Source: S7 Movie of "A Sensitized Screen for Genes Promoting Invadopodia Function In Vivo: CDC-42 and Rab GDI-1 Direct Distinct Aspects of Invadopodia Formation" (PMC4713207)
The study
The authors use the anchor cell of living C. elegans larvae, a uterine cell that crosses the underlying basement membrane into the vulval tissue, to study how invadopodia (small F-actin-rich, membrane-associated protrusions) are built. They combine RNAi with live imaging of anaesthetised worms.

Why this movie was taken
It belongs to a set of matching time-lapses comparing one membrane marker in wild type and in several RNAi treatments. Here the worm was treated with lin-3 RNAi, so it lacks the vulval precursor cells, which were already known to give off an unidentified diffusible cue that stimulates invasion. One panel, a 3D reconstruction of a lateral-view spinning disc confocal time-lapse. Cyan: mCherry::PLCδPH expressed in the anchor cell, a probe for the phospholipid PI(4,5)P2, a component of the invadopodial membrane. Magenta: laminin::GFP, marking the basement membrane. Frames 1 min apart, 40 min in total as stated (the file has about 36 frames); no running clock. Scale bar 5 µm.

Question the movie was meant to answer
Without the vulval cells, where in the anchor cell is the PI(4,5)P2 marker found, and how does its distribution behave over time relative to the basement membrane?

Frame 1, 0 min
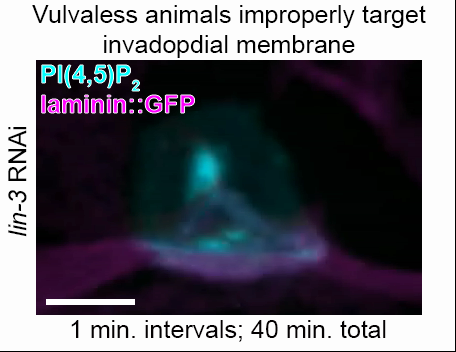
The anchor cell sits in the uterus on a laminin-rich basement membrane, with the vulval tissue normally lying just beneath. From other work, small, dynamic F-actin invadopodia on its basal, invasive membrane breach the basement membrane (PMC4771172), PI(4,5)P2 is normally polarised to that membrane, and lysosomal exocytosis delivers membrane to the invading protrusion (PMC7815685). LIN-3 is the EGF-like signal by which the anchor cell induces vulval fates. Without it the precursor cells beneath are not induced, so their diffusible cue is missing (PMC13588180). The experiment asks whether the anchor cell can still deliver invadopodial membrane to the right surface without that cue.

At the start, the cell holds its PI(4,5)P2 probe in several places. The strongest concentration lies deep in the cell body, about 4.6 µm from the basement membrane, while smaller patches sit just above the basal surface and a weaker band follows it. Some basal polarity remains, since the basal zone averages about 1.4 times the rest of the cell, but the wild-type cell of the matching movie keeps this ratio above 2. Much marked membrane is therefore away from the site of invasion. The deep patch could be an internal store of vesicles or misplaced plasma membrane; one frame cannot separate these. Laminin runs unbroken beneath the cell, bowing slightly downward, with no visible breach.

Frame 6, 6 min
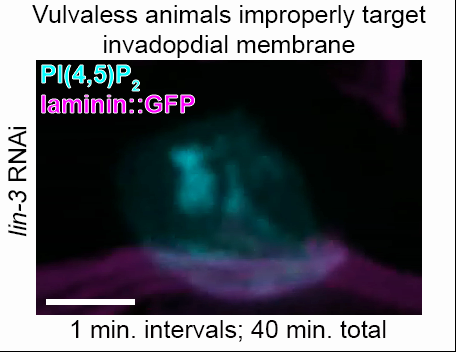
The anchor cell keeps its main PI(4,5)P2 pool in the cell body while the smaller basal accumulations turn over. The two patches just above the basal surface dim within a minute; a single patch brightens about 1.6 µm nearer one edge at 2 min, then fades into the weak basal band by 3 min. One patch may have moved, or an old one may have dispersed as a new one formed. Either would fit the minutes-scale turnover of invadopodia, though without an F-actin marker these could equally be vesicles. The deep pool persists but loses about a third of its peak brightness by 5 min as it stretches, and a thin strand with a small bright spot slopes from it toward the basal side. This could be a membrane link or vesicle traffic; its direction is unresolved.

By 6 min the deep signal is a broader, brighter mass with a separate column beside it. The whole cell profile enlarges by about a fifth in the same step and laminin elsewhere moves, so a change of tilt or depth probably explains much of this. Mislocalised membrane thus seems to be dynamic rather than inert, but no strong basal focus replaces the lost patches. Laminin remains continuous, with no breach visible.

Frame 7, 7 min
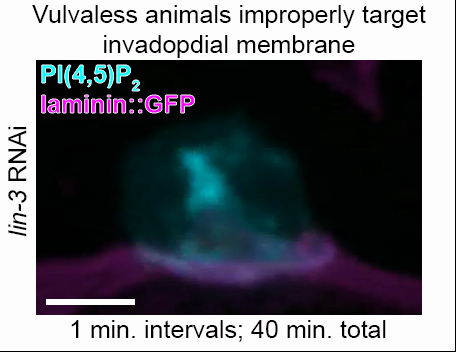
The anchor cell still holds most of its PI(4,5)P2 marker deep in the cell body, so the membrane remains mistargeted. The broad mass and separate column seen at 6 min now appear as one tapering body that ends well short of the basement membrane. The two pools may have fused, but one may simply lie in front of the other: laminin away from the cell shifts by more than a micrometre, and the laminin band under the cell looks thinner, as if the worm had tilted. I would not read this minute as directed transport.

Only faint probe patches lie just above the basal surface, so there is no sign that the deep pool has been delivered there. A dim haze containing both markers now rises more clearly between the basal surface and the deep pool. It is probably basement membrane seen obliquely through the reconstruction, though laminin within the cell cannot be excluded. Laminin remains continuous, with no visible breach.

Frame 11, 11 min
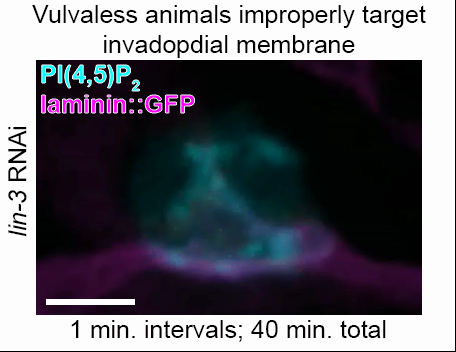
The anchor cell now redistributes its PI(4,5)P2 marker: the deep pool shrinks while basal accumulations return. The deep pool is still compact and strong at 8 min, narrows at the waist by 9 min, then dims into a thin, branched strand by 11 min. One branch slopes toward the basal surface, carrying a small spot at 10 min. A basal focus at one edge of the cell strengthens by 9 min, another appears near the opposite edge at 10 min, and that one is brighter, with a smaller neighbour, at 11 min.

Membrane may therefore be moving from the deep store to the basal side, but spots one minute apart cannot be tracked, and local PI(4,5)P2 synthesis or probe exchange would look similar. Renewed tilting may also contribute, since laminin shifts again. Targeting remains incomplete: marker also brightens near the cell's upper side, away from the basement membrane. The basal foci could be invadopodia, yet laminin beneath them shows no clear breach.

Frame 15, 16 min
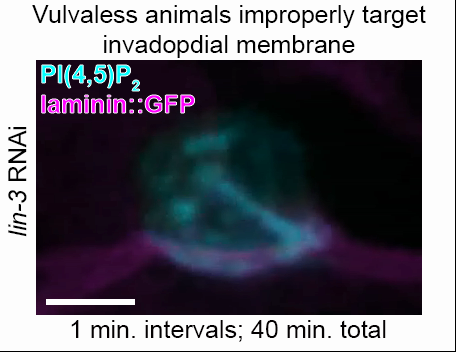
The anchor cell now consolidates its PI(4,5)P2 marker into a continuous tract from the cell body to one basal corner, rather than focusing it across the invasive surface. The basal focus there broadens by 14 min, its smaller neighbour having gone by 13 min, and the sloping branch sharpens to meet it by 16 min. This persistence favours a membrane sheet or fold seen edge-on over passing vesicles, although the cell's own lateral edge could look the same.

Mistargeting continues: the deep pool rebuilds at 13 min, then thins and splits into a bar near the upper side and a weaker remnant. A separate patch near one flank lasts from 13 to 16 min, longer than the early basal patches, while the other upper patch fades.

From 14 min, marker also appears along the outer side of the laminin band. That probably reflects tilt of the curved basal surface, because laminin shows no gap, though an unresolved protrusion is possible.

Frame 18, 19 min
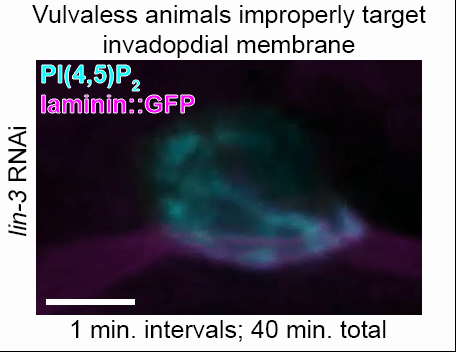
The anchor cell now adds a PI(4,5)P2 focus to the middle of its invasive surface, while marker elsewhere is rearranged rather than cleared. A basal focus brightens by 18 min and broadens to about 1.7 µm by 19 min. It lies between two laminin lines, probably the near and far rims of a cupped basement membrane viewed obliquely, which supports the earlier tilt reading over a protrusion through the laminin. This focus could be a cluster of invadopodia or a flat membrane patch.

Elsewhere targeting stays poor. The bar near the upper side brightens at one end at 17 min, then breaks up, and a patch remains on the upper flank. The brightest non-basal signal falls slightly, so the basal gain is not matched by a non-basal one, but the strongest basal signal stays at the corner. The sloping tract bends and its upper part fades, and at 19 min the corner focus divides, with a peak carrying both markers about 2 µm farther out. The cell body also begins to lean away from that corner, its centre moving from about 1 to 2 µm off the middle of its basal contact. The cell may be extending its edge along the basement membrane, though the specimen also shifts. The tract's remodelling fits a membrane fold, but laminin running alongside it makes the cell's own basal edge equally plausible. No breach is visible.

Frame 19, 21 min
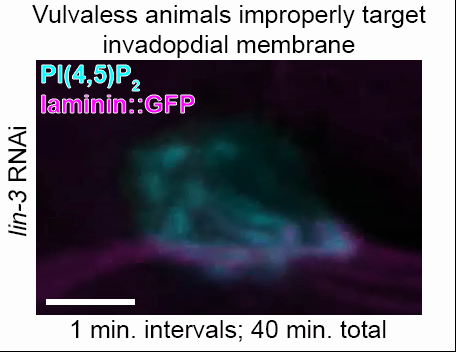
The anchor cell fails to hold its new basal PI(4,5)P2 focus, while marker persists on its flank and upper side. The 2 µm basal patch of 19 min has given way by 21 min to weak, diffuse signal along and just beyond the laminin band. An invadopodial cluster could disassemble this fast, but the two laminin rims also merge into one flatter band and the whole specimen shifts, so a change of tilt may have smeared a persistent patch. The signal beyond the laminin is not good evidence of invasion, because the band still crosses it without a clear gap.

Toward the corner, the sloping tract now looks like two strands, one lying clear of laminin. That makes at least this strand more likely to be the cell's own membrane fold or lateral edge than its basal rim. The outer corner peak broadens and still carries both markers, consistent with membrane held against basement membrane there, away from the middle of the invasive surface.

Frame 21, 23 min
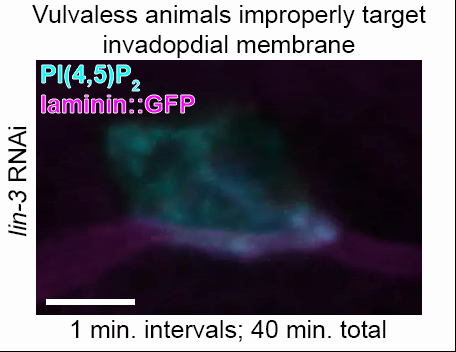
The anchor cell now regains a small PI(4,5)P2 focus on its invasive surface while its flank loses marker, but its signal as a whole does not move to the basal side. Flank signal fades by about a quarter, and the patch just above the basal surface on that side, still bright at 22 min, is almost gone by 23 min. The upper corner brightens briefly at 22 min and then dims, though marker persists there. Over the last minute, diffuse probe in the laminin band gives way to a focus about 1.5 µm wide at its lowest point, and the corner resolves into two foci. Total probe signal in the cell falls by about a tenth and average basal signal does not rise, so some of the flank loss may be general dimming. The new focus could be a forming invadopodium, but the cell and basement membrane have also shifted, and refocusing could sharpen existing signal.

The signal beyond the laminin at 21 min is gone within a minute and the band is unbroken, which favours tilt over a protrusion. The sloping tract is now one thin line apparently carrying both markers; this weakens my earlier preference for a membrane fold and makes the basal rim, seen obliquely, plausible again.

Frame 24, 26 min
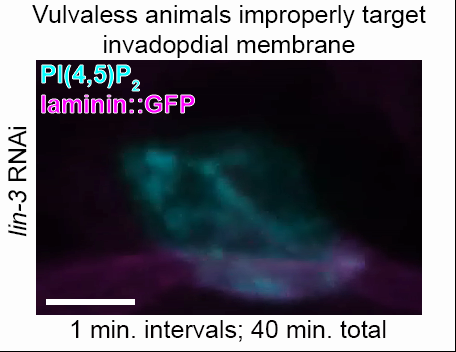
The anchor cell now sustains PI(4,5)P2-marked membrane on its invasive surface, yet still holds it elsewhere. The small basal focus of 23 min spreads to about 2.3 µm by 24 min and 3 µm by 25 min, and remains as a patch at 26 min, outlasting the one that dispersed by 21 min. It could be an invadopodial cluster or a flat membrane domain. It lies within the laminin cup, whose rims separate again as the specimen tilts and shifts at 26 min, and no clear breach is visible.

The two corner foci weaken, leaving mainly laminin there by 26 min. Meanwhile marker strengthens modestly in the cell body: by 25 min it borders a rounded dark region, possibly the nucleus or a vacuole, and by 26 min it is concentrated in the upper corner and the sloping tract. Much of the upper tract now carries probe without obvious laminin, so my 23 min reading of it as basal rim looks less likely than a membrane fold or lateral edge. The last step needs caution: in that minute the specimen moves by about 2 µm and both the cell's profile and its total probe signal jump by about a fifth, so much of the final brightening may come from the changed view.

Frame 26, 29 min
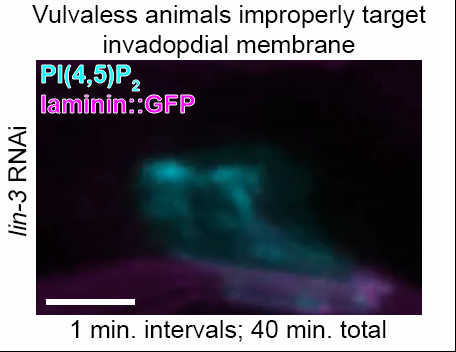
The anchor cell now gathers its PI(4,5)P2 marker at the side facing away from the basement membrane while its invasive surface loses signal. The upper-corner patch becomes a bright bar by 27 min, and a second bar builds beside it at the top of the sloping tract. Both persist at 29 min. Below them, the small focus near the basal rim is gone by 27 min, and the basal patch shrinks and dims to faint spots by 29 min.

Without the vulval cue, the cell probably inserts or retains invadopodial membrane here instead of returning it to the basal side, though stalled recycling vesicles could look similar. The contrast may be exaggerated, because the specimen sinks until the lower laminin rim meets the edge of the view.

The tract's lower part blurs into haze carrying both markers, so its identity remains unsettled. A small spot with probe reappears in the laminin-rich corner, but laminin shows no clear breach.

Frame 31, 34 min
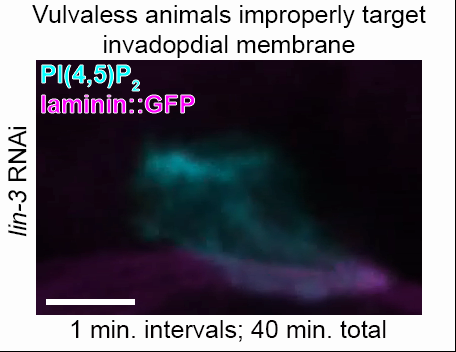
The anchor cell keeps its main PI(4,5)P2 pool on the side facing away from the basement membrane, joining the two upper bars into one domain. The bars largely close their gap by 31 min and form a band about 7 µm long at 33 min, then the band dims and frays at 34 min, with the old upper corner still strongest. Marker has now stayed on this side since 26 min, outlasting the patches in the middle of the invasive surface. A continuous band fits a domain of misplaced plasma membrane somewhat better than scattered stalled vesicles, though closely packed vesicles could look the same.

The cell body now leans furthest from its foot: its centre lies more than 4.5 µm to one side of the middle of its basal contact at 30 to 31 min, while the contact stays about 10 to 11 µm long. The cell may be shearing over an anchored base, although rotation of the worm could give this view.

The invasive surface recovers little: only a faint patch lies within the laminin cup from 32 min, and a weak spot lingers low on the flank. The sloping tract loses its sharp upper link to the band by 32 min and becomes diffuse haze, so it is probably remodelling membrane, although tilt may blur it. Laminin concentrates at the corner, then spreads again as the specimen shifts, with no clear breach.

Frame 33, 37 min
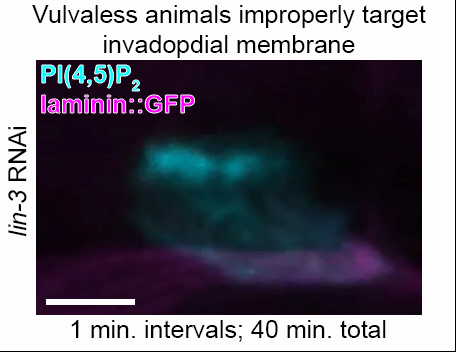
The anchor cell ends up with its strongest PI(4,5)P2 concentration still on the side facing away from the basement membrane, now about 11 minutes after it built up there. The band that had dimmed at 34 min brightens again by 35 min, and by 37 min it has resolved into two patches with a narrow gap. The 34 min dimming was therefore not lasting clearance, and the split weakens my preference for one continuous plasma-membrane domain: closely spaced membrane patches or vesicle clusters fit as well.

The invasive surface gains no comparable focus. The faint patch low in the laminin cup disperses, leaving diffuse probe and a small weak streak nearer the flank by 37 min, and the low flank spot fades. Without the vulval cue, basal targeting thus looks unstable rather than absent. The former tract is now faint strands and haze, with a shoulder above the laminin-rich corner that could be cell edge or tilt. Laminin flattens but shows no clear breach.

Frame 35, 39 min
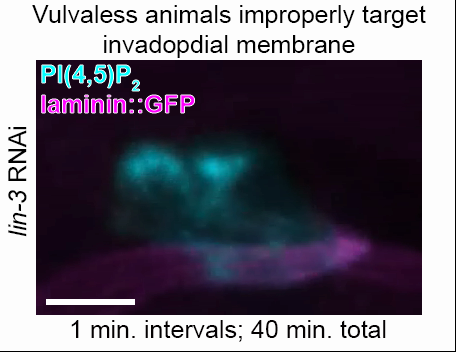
The anchor cell ends the movie with its PI(4,5)P2 marker still concentrated opposite the basement membrane, about 13 minutes after that pool built up. The two patches separate further. One now arches over a darker region of the cell body, while the other brightens into a wedge with a faint tail toward the basal side. Separate changes in shape and brightness fit distinct membrane domains or vesicle clusters better than one continuous sheet.

The invasive surface regains a weak patch, seen at 38 min and more compact by 39 min, roughly below the wedge. The tail fades before reaching it, so delivery from above is only a guess; local PI(4,5)P2 synthesis or tilt, as the specimen shifts by about a micrometre, could also produce it.

Laminin still shows no clear breach. Without the vulval cue, this cell seems able to form basal membrane foci, but not to keep its marked membrane focused there.

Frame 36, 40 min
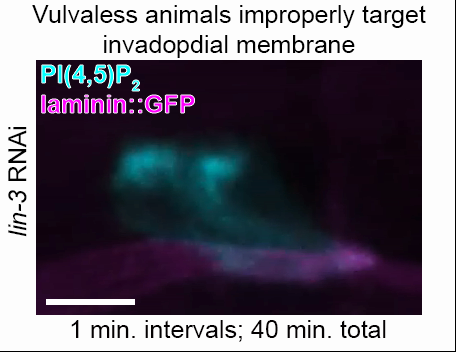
The anchor cell keeps its main PI(4,5)P2 pool on the side facing away from the basement membrane, now about 14 minutes after that pool built up, while its weak basal patch again fails to become a stable focus. The compact patch of 39 min spreads into diffuse signal that largely overlaps laminin. Invadopodial membrane could disperse this fast, but the laminin cup also flattens and tilts in the same minute, so part of the loss may be blurring.

The two upper patches stay separate, with the arched one now more block-like. The wedge's tail continues as faint haze toward the laminin-rich corner rather than the basal patch, which weakens my guess of delivery from above; it is probably the remnant of the sloping tract, either fold or cell edge.

Laminin remains unbroken. Over this movie, the cell without the vulval cue makes foci in the middle of its invasive surface but loses them within about 6 minutes. Only the accumulation at one basal corner lasted longer, from about 10 to 25 min, and it too gave way to the non-basal pool.

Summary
From other work, the anchor cell breaches the basement membrane with dynamic invadopodia (PMC4771172), PI(4,5)P2 is polarised to its invasive membrane, and a vulval cue promotes invasion (PMC7815685). In this cell, lacking that cue, the probe starts mainly in the cell body, about 4 to 5 µm from the basement membrane, with small patches just above the basal surface (0 min) that fade by about 3 min. By 11 min this pool has thinned to a branched strand while basal and corner foci appear and total signal hardly changes. A sloping tract then links the cell body to one basal corner (16 min), which is often the brightest site until about 25 min. Patches in the middle of the invasive surface form and fade (18–21 and 23–29 min). From 26 min the main pool rebuilds on the side facing away from the basement membrane, forms a band by 33 min, and remains as two patches at 40 min, as the cell body leans over its basal contact. Laminin shows no clear breach. Abrupt changes of view at 6 and 26 min enlarge the cell's profile by about a fifth, so changes in those steps are uncertain. Times assume that the 36 frames span 40 min.

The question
The movie answers it for this cell. PI(4,5)P2 marker is both basal and non-basal, and its basal bias is weak: basal signal averages about 1.1 times the rest (0.85–1.4, lowest at the end). In the matching movies this ratio is about 2.5 in wild type, 2.3 in *gdi-1* RNAi and 2.8 in *cdc-42* RNAi. The brightest point is basal in only 10 of 36 frames here, all between 11 and 25 min and mostly at the corner, but in every frame of the other three. Basal targeting is thus unstable rather than absent: foci elsewhere on the invasive surface last up to about 6 min, the corner accumulation about 15 min, and the late non-basal pool at least 14 min. The movie cannot show whether that pool is plasma membrane or vesicles, whether marker moves between sites, or whether basal foci are invadopodia. F-actin movies of other animals mark about 5 invadopodia at a time in *lin-3* RNAi against about 8 in wild type, so some may be. With one animal per treatment, the link to the missing cue needs more animals.

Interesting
1. The late pool lies about as far from the basement membrane (4 to 5 µm) as the early one, but changes from a column to a band, while the cell body's centre shifts from about 1 to more than 4 µm off the middle of its basal contact. The cell may lean over an anchored base, drawing membrane to its upper side. Moderate confidence in the change of shape, low in the cause, because the specimen tilts. Test: drift-corrected volumes with F-actin and polarity markers.

2. Upper marker builds as the basal patch fades (26–29 min) with total signal nearly constant, as if both sites drew on a limited membrane supply; the reverse trade occurs at 8–11 min. Low confidence: from 34 to 39 min the upper pool grows without basal loss, and part of the basal surface nears the edge of the view at 29 min. Test: photoconvert a membrane-anchored marker in one pool and follow it, alongside a PI(4,5)P2-synthesis enzyme and an endolysosomal marker.

3. A sloping tract reaches a laminin-rich corner, clearest around 16 min and hazy later. It could be a membrane fold, the cell's lateral edge or obliquely viewed basal rim. Laminin near the cell body at 0 min supports the last, and laminin also climbs beside the cell in the wild-type and *cdc-42* movies. Around 8–14 min the pool and tract separate two dim parts of the cell, so a border between two marked cells is a further possibility. Low confidence. Test: view single optical sections and rotated volumes with nuclear and independent plasma-membrane markers.

